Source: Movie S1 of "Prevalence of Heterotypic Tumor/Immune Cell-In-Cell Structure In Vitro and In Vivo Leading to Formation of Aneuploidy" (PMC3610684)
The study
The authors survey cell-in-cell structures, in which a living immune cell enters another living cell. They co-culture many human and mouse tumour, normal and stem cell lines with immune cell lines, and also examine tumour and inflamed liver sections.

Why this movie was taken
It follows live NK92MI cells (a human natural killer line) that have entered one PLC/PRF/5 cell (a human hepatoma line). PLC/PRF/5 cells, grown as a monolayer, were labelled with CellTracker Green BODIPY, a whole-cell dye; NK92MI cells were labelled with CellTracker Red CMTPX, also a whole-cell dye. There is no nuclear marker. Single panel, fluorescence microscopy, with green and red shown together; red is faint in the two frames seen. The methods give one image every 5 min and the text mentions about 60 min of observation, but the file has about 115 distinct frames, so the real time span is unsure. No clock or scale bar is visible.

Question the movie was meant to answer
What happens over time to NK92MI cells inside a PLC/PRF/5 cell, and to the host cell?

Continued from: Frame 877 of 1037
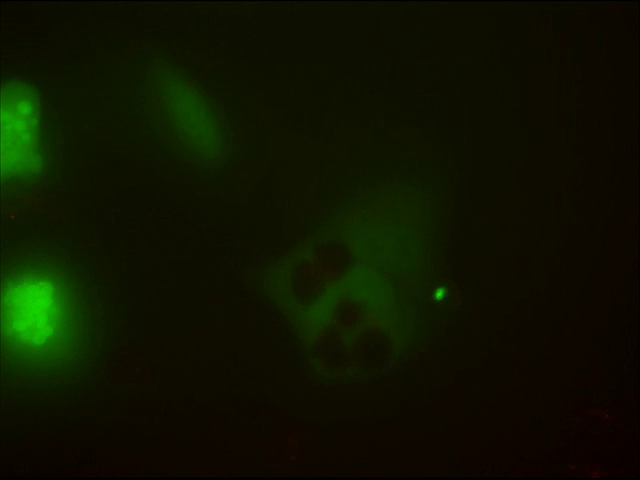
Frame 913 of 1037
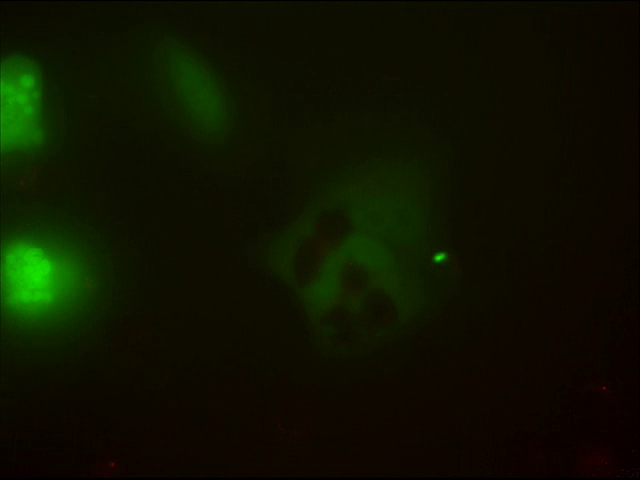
The NK cells keep trading contacts inside the intact hepatoma host. The two recently resolved bodies first press into one broad space again, then separate as BODIPY-labelled cytoplasm returns between them. The one farther from the free cytoplasmic bridge joins the small cell above in a slanting chain, and that small cell lengthens, with faint CMTPX inside. This renewed merging makes recent cytokinesis less convincing than separate cells pressing and overlapping, though earlier division remains possible.

The other body ends smaller, uneven and mottled. It may be deforming under a thin layer of host cytoplasm or leaving the focal plane; early NK degeneration is possible, but no fragments are clear. The free-margin pair fuses in outline, then notches again, with CMTPX at the junction. The host shows neither blebs nor abrupt dye loss.

The lower bright edge cell forms distinct round blebs beside a dim, wedge-shaped extension, then returns to a compact, knobbly cluster. Its continued blebbing keeps apoptosis likely, while its strong BODIPY still argues against lysis.

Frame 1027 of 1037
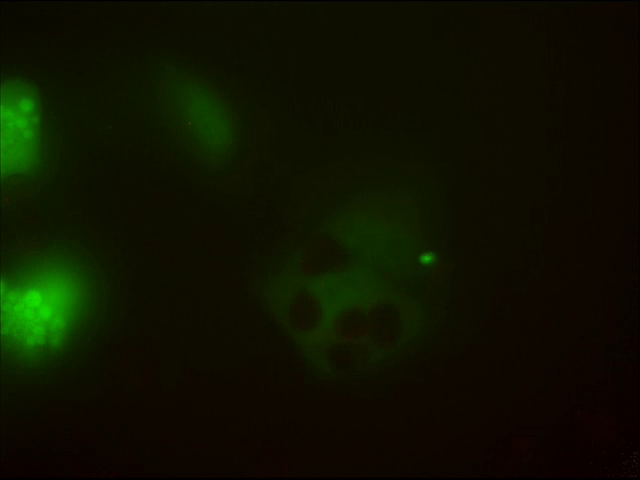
The NK cells are still rearranging inside the intact hepatoma host, and five bodies remain as the movie nears its end. The free-margin pair parts, rejoins into one long space, then separates with a clear band of BODIPY-labelled cytoplasm between its cells. One cell rounds up deep in the host. The other becomes angular where the bright cytoplasm meets the dimmer neighbouring region, with almost no rim on its outer side. It may be squeezed at a cell border or barely covered, but it has not left.

In the inner group, the mottled body stays uneven for most of the interval and ends as a small, roughly oval gap with a paler patch beside it. No fragments separate from it, so degeneration is not shown, but it is not excluded either. The small cell rounds up and presses side by side against another after repeated contacts. These reversible changes in the other four favour live, motile NK cells, though host contraction could contribute. The host holds its BODIPY steady over this interval, without blebs.

The lower bright edge cell stays a cluster of dye-filled round bodies. Such persistent blebbing fits apoptosis without lysis. NK cells lie close outside it, but an NK cause is not shown.

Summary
A PLC/PRF/5 hepatoma cell carries NK92MI killer cells inside it, probably in vacuoles that exclude its BODIPY dye. CMTPX is weak, but as strong in the gaps as in NK cells outside early on, so most gaps are probably NK cells. Frame 1 shows two clear gaps and a possible third; by frame 214 the host has rounded up and four bodies lie in two pairs. They elongate, notch, merge in outline and separate again, with no visible exit. Around frames 838–877 the largest body resolves into two, and five remain at frame 1027. The deformations reverse, as expected of soft, probably live cells, host contraction or both. The host never blebs; its BODIPY falls gradually by about a fifth, against under a tenth in an empty-looking cell nearby, perhaps because it flattens. Two bright hepatoma cells at the field's edge fare worse: the upper condenses around frame 475 and is motionless after about frame 537, and the lower becomes a cluster of blebs after about frame 802. The file holds about 83 distinct images, which at 5 min would span nearly 7 h; a 60 min span would need one about every 44 s.

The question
The movie answers this partly. The NK cells remain inside, move and deform repeatedly, and none visibly escapes or breaks up (frames 289, 577, 802, 1027), although one inner body stays mottled near the end. Apparent exits at the thin host margin reversed, at frames 403 and 802; one body is barely covered at frame 1027. The host stays intact, so no lysis is seen. In other work on this cell pair over 24 h, under 13% of inner NK cells died but over 60% of hosts did [PMC9016064], so a longer movie might end differently. Neither viability nor final fate is established.

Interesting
1. The number of resolved bodies rises twice, perhaps by different routes. The first gap doubles in area within two images (about frames 137–161), more than division of one sphere predicts, so a second cell entering or emerging is likelier. The late split keeps the area of one unusually large body, so division or two overlapped cells both fit. Inner-cell division is known but uncommon in homotypic entosis [PMC10907354]. I have low confidence in division. Confocal z-stacks with H2B-labelled NK cells would show mitosis.

2. The host's nucleus is probably the brightest zone, moulded between the gaps, with a nucleolus-like spot at times. A crescent-shaped host nucleus is typical of entosis [PMC10907354]. I have moderate confidence; a nuclear dye would test it. The inner cells also merge in outline and change partners, either sharing a vacuole or pressing separate ones together; a host-membrane reporter would show which.

3. The host stays smooth while both edge cells, which have NK cells close outside, condense or bleb. Enclosure might protect this host: NK92 granzyme B can be trapped in the vacuole and kill the inner cell instead [PMC3824662]. But inner NK cells killed hosts more often than outside contact did in this cell pair [PMC9016064], and heavy dye load or phototoxicity could kill the edge cells. Death of the edge cells is likely; an NK cause is a guess. Caspase-3 and granzyme B reporters, with NK-free imaged controls, would test this.

